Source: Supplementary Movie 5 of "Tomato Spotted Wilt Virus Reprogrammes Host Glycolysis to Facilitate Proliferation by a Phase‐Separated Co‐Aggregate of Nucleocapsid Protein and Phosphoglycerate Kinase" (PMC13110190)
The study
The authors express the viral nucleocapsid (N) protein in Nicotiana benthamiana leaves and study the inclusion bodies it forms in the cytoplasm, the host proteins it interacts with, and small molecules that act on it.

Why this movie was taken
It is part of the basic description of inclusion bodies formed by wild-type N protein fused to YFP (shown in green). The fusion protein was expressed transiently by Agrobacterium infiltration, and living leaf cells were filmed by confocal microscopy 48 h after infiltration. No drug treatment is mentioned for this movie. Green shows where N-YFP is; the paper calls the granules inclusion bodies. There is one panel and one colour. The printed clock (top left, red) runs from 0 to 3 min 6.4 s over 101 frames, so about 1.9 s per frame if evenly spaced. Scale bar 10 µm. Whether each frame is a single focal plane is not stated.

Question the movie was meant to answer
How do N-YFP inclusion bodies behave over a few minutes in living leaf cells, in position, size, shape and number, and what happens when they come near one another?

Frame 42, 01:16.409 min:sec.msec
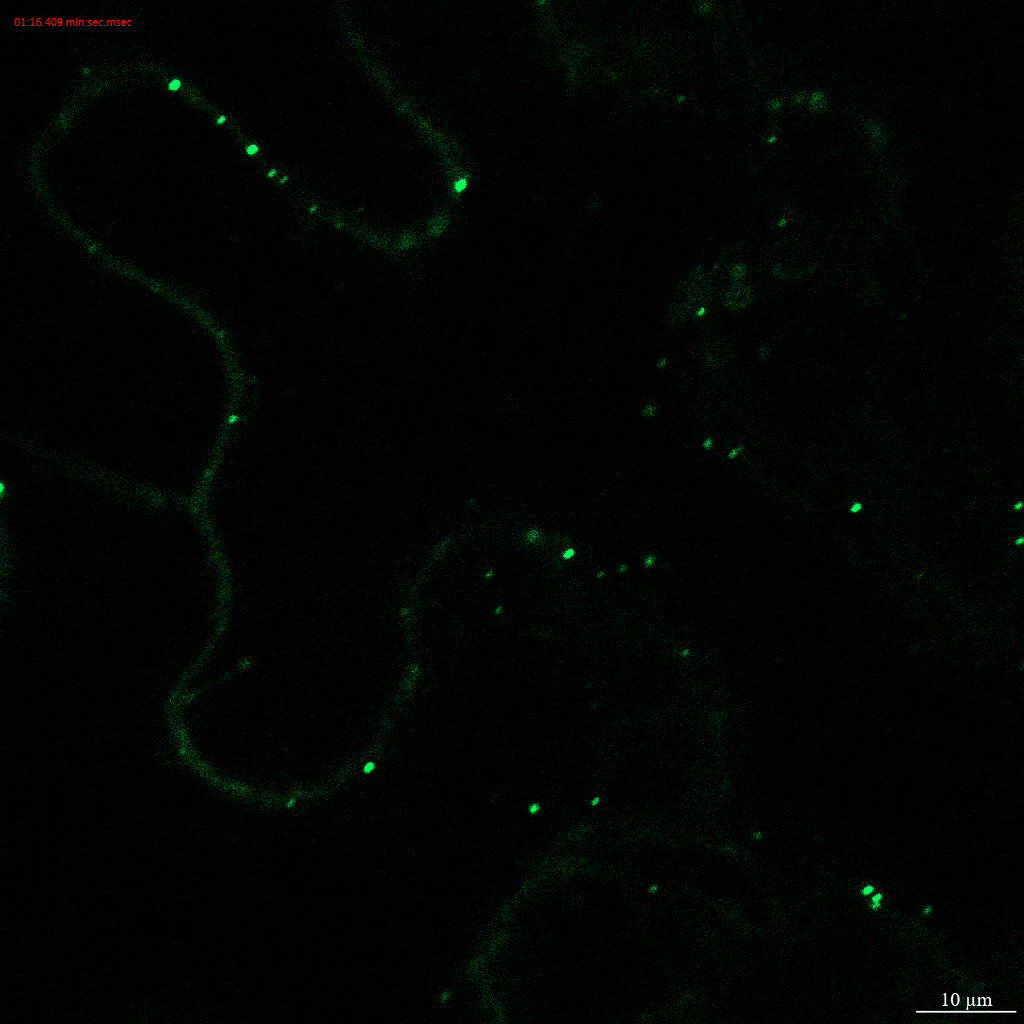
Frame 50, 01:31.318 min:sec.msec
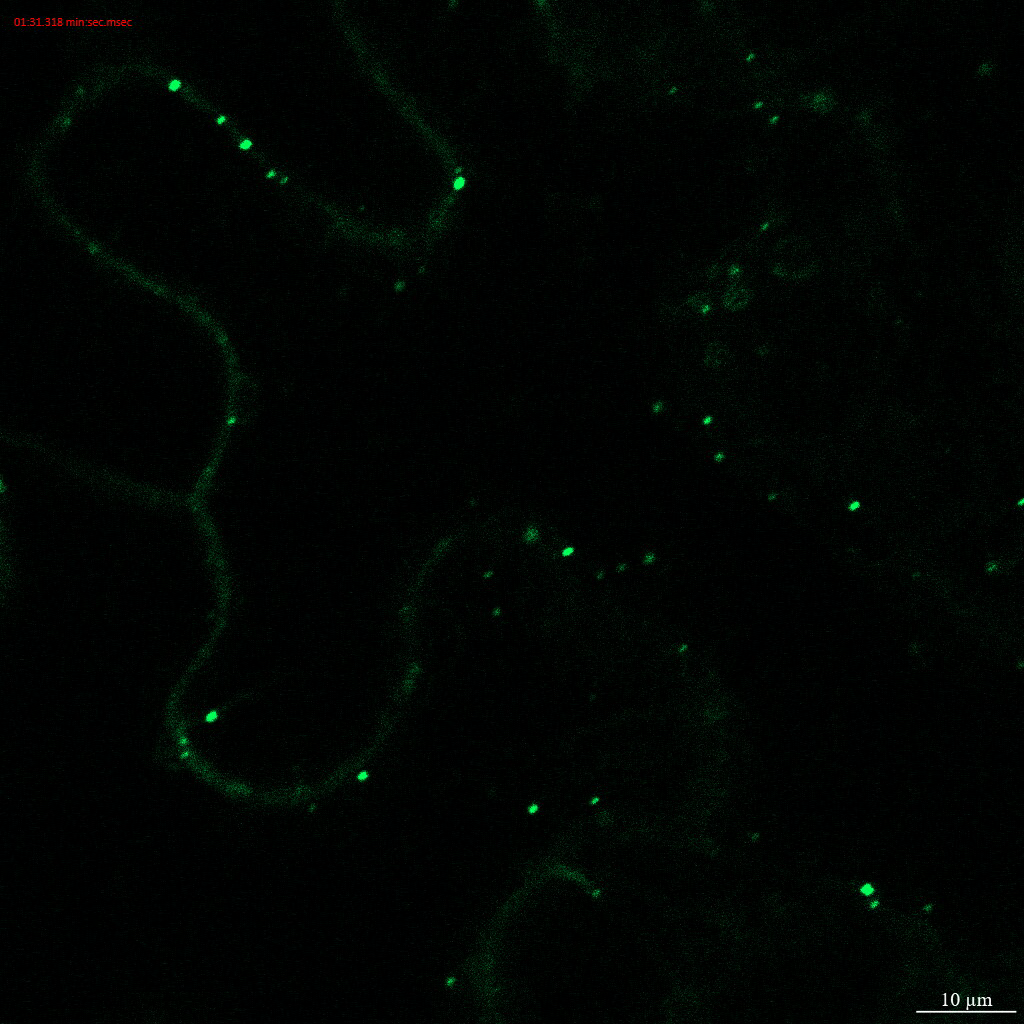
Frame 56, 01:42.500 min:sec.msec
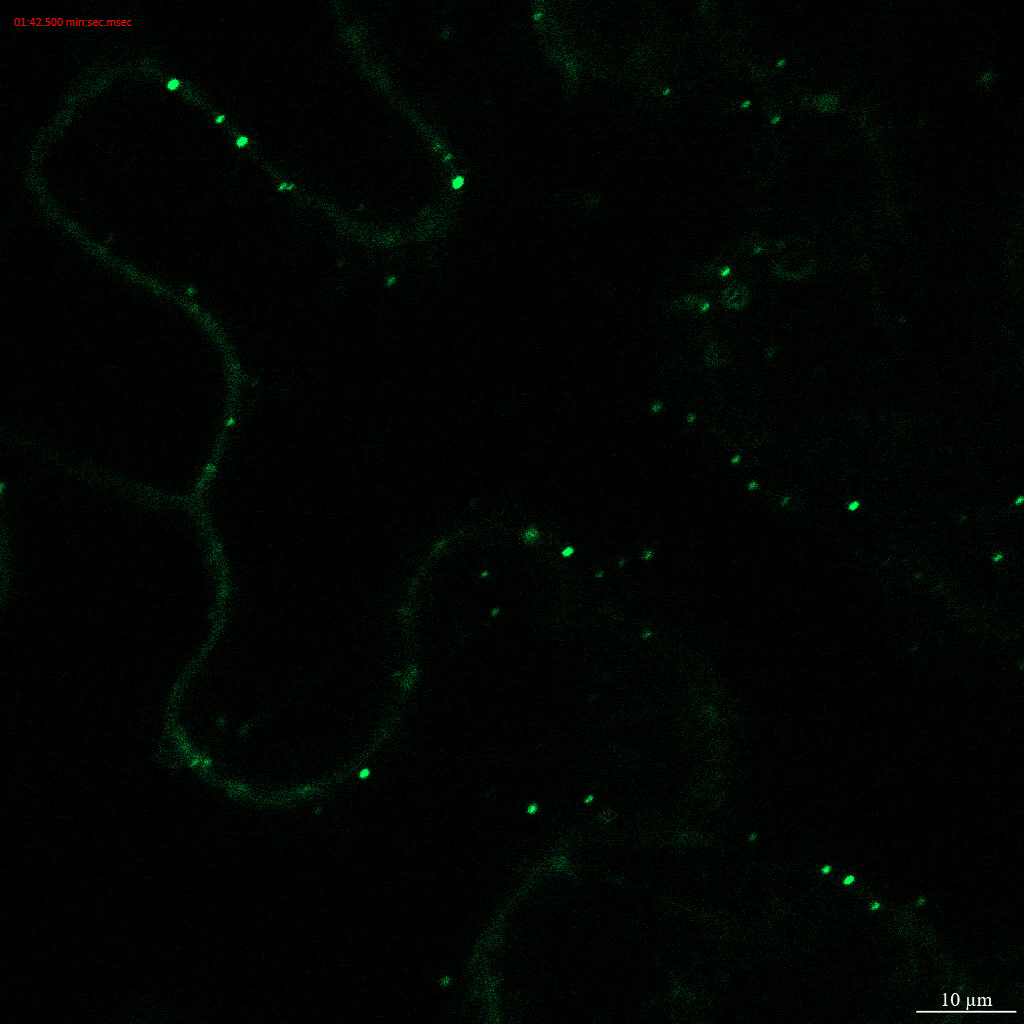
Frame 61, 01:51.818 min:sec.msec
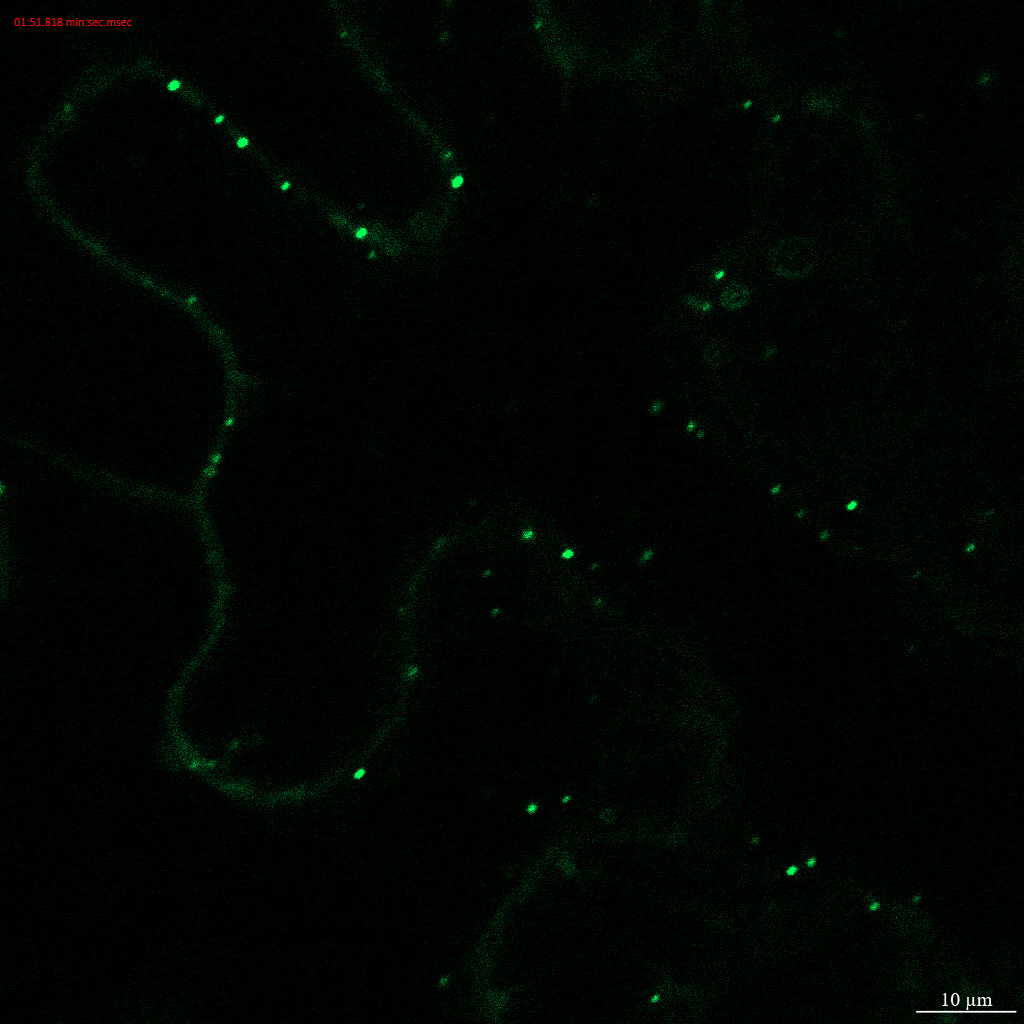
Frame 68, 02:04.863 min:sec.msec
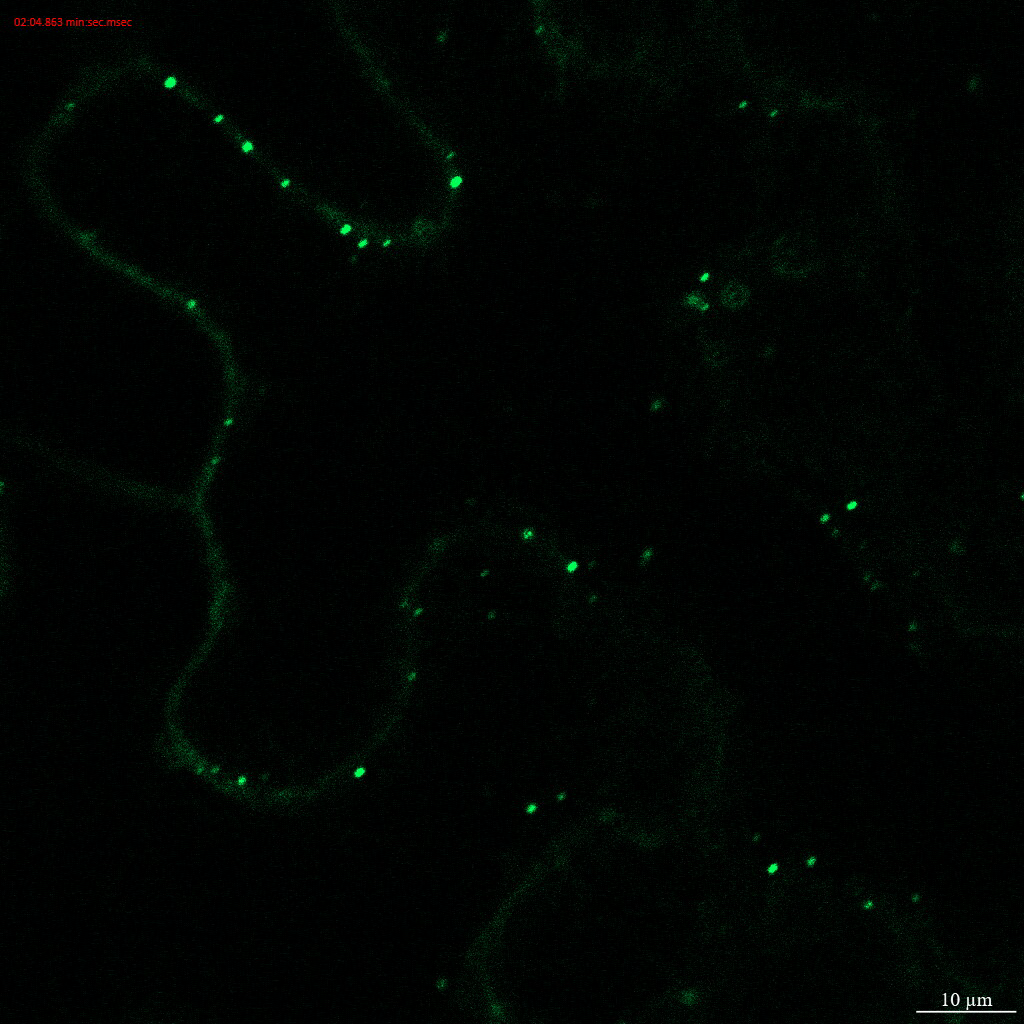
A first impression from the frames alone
Inclusion bodies collect one after another beside a ring-shaped structure and stay there. Seen: the ring is present from the first frame with no body settled on it. One bright body sits beside it by about frame 35, two by frame 56 and a compact group of three from about frame 66-72 to the end, while other bodies in the same cell keep moving. Members stay resolved about 1 µm apart instead of rounding into one. Known: epidermal plastids are a few µm wide and lie in thin cytoplasm that would outline them as a ring. Inference: the ring surface, or ER/actin wrapped round it, may capture bodies. The background mentions no organelle docking. A chance eddy of streaming or a local change of focus could also do it.

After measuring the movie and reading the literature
Granules gather near a ring, cause unknown
In one leaf cell, three or four glowing granules of viral protein came to rest near a faint 3 µm ring, more than at almost any comparison spot in the film, but they stayed about 2 µm outside its rim and none of three other rings gained a settled group, so there is no support yet for the ring catching them.

What cannot be claimed comes first. The test that capture needs, arrival and stay at many rings, has a count of 1 of 4: in this movie one ring has a settled group and two others do not, and in Movie 6 an isolated ring has no body within 5 µm in any of 63 frames. The test of cause, with ER, actin and plastid markers in z-stacks, cannot be run on one colour in one plane.

The gathering itself is confirmed. Inclusion bodies of viral N protein detected between 1.5 and 5 µm from the ring rise from an average of 0.35 in the first 20 frames to 2.95 in the last 20. Among 86 control sites beside other bodies, one ends as full and none gains as much. All three tracks here stay at least 32 frames, against 32 of 96 elsewhere and 6 of 22 elsewhere in that cell. These counts went against my first draft, which called the pause ordinary. They come from a single site picked because it looked unusual, and the control sites may include empty vacuole, so the chance values of about 0.04 are only a guide.

Three observations speak against the ring's surface as the holder. The second body moves away from the ring, from 2.5 to 3.6-3.8 µm, before it rests. At the end the detected bodies lie 3.7-4.2 µm from the ring centre, about 2 µm outside the rim. And two of the three come into view almost in place, brightening as they narrow or replacing a blurred patch. They may have risen into focus, or condensed there from dilute protein; these data do not separate the two.

The ring's identity is open. Equal radii in two rings and centre streaks aligned with in-focus bodies suggest an out-of-focus body. But the streak of the Movie 6 ring wanders from 22 to 82 degrees, its mean profile has no dark band and I saw no body become a ring. A plastid outlined by thin cytoplasm fits at least as well.

The paper uses this movie for a fusion at the lower right, and neither its passages nor Figures 2-5 and 7 mention or mark the ring. The nearest paper opened shows rhabdovirus granules tethered to ER and carried on ER/actin. What remains new is small: one local group of N bodies, resting apart near a ring, for a reason not tested. Bodies drifting into a quiet patch of cytoplasm is my preferred account, at about 65%.

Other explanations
1. Ring or ER/actin around it captures bodies (about 15%). For: occupancy and dwell above control. Against: 2 µm gap, B moves outward, 3 of 4 rings empty of a settled group.
2. Bodies condense there from the dilute patch (about 15%). For: patch gives way to bright bodies in place. Against: narrowing with brightening is also what refocusing gives. Not separable in one plane.
3. Noise, drift, bleaching, splicing (under 5%): checks.
RING IDENTITY, a separate question: plastid outlined by cytoplasm about 45%, out-of-focus large body about 40%, other 15%. For defocus: equal radii; streaks at 32-61 degrees against in-focus bodies at median 39 (391 detections). Against defocus: in Movie 6 the ring's streak wanders from 22 to 82 degrees while 83 body detections there have median 34, IQR 10-46; its mean profile has a shoulder, no dark band; no body was seen turning into a ring. My template search for more rings matched noise at many places and is not evidence.

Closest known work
PMC8887900 (opened by passages) is nearest: BYSMV P granules in N. benthamiana epidermis are tethered to ER, travel with ER/actin and fuse. Same: cell type, viral condensates, movement. Differs: virus and protein, markers used. Left as new: one local group of N-YFP bodies that stay separate near a ring, cause untested.
PMC12451621 (opened): TSWV N-GFP near nucleus and periphery, then aggregates; no dynamics in passages read.
PMC4363525 (opened): IYSV N aggregates in cytoplasm and periphery; no ring.
PMC3529358 (opened): potato mop-top TGB2 on ER, mobile granules and chloroplast envelopes; other virus, label on the plastid itself.
PMC11094753 (abstract opening only): epidermal cytoplasm about 100 nm thick in places.

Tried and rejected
Withdrawn from my first draft: that pauses here are no longer than elsewhere, and the label artefact; the control-site and dwell counts went against them. Also weakened: the ring as a defocused body. The Movie 6 disc that brightens from peak 91 to 252 saturates and does not narrow, so it is not a clean example of refocusing. Site C measurements before frame 62 often caught body A and are unused. Tracks were linked automatically and not hand-corrected. Control sites may include places without cytoplasm, which favours ring 1. Earlier tile counts of clusters elsewhere (39, 24, 22 frames against 33-34 here) depend on a coarse grid; I rely on a check.

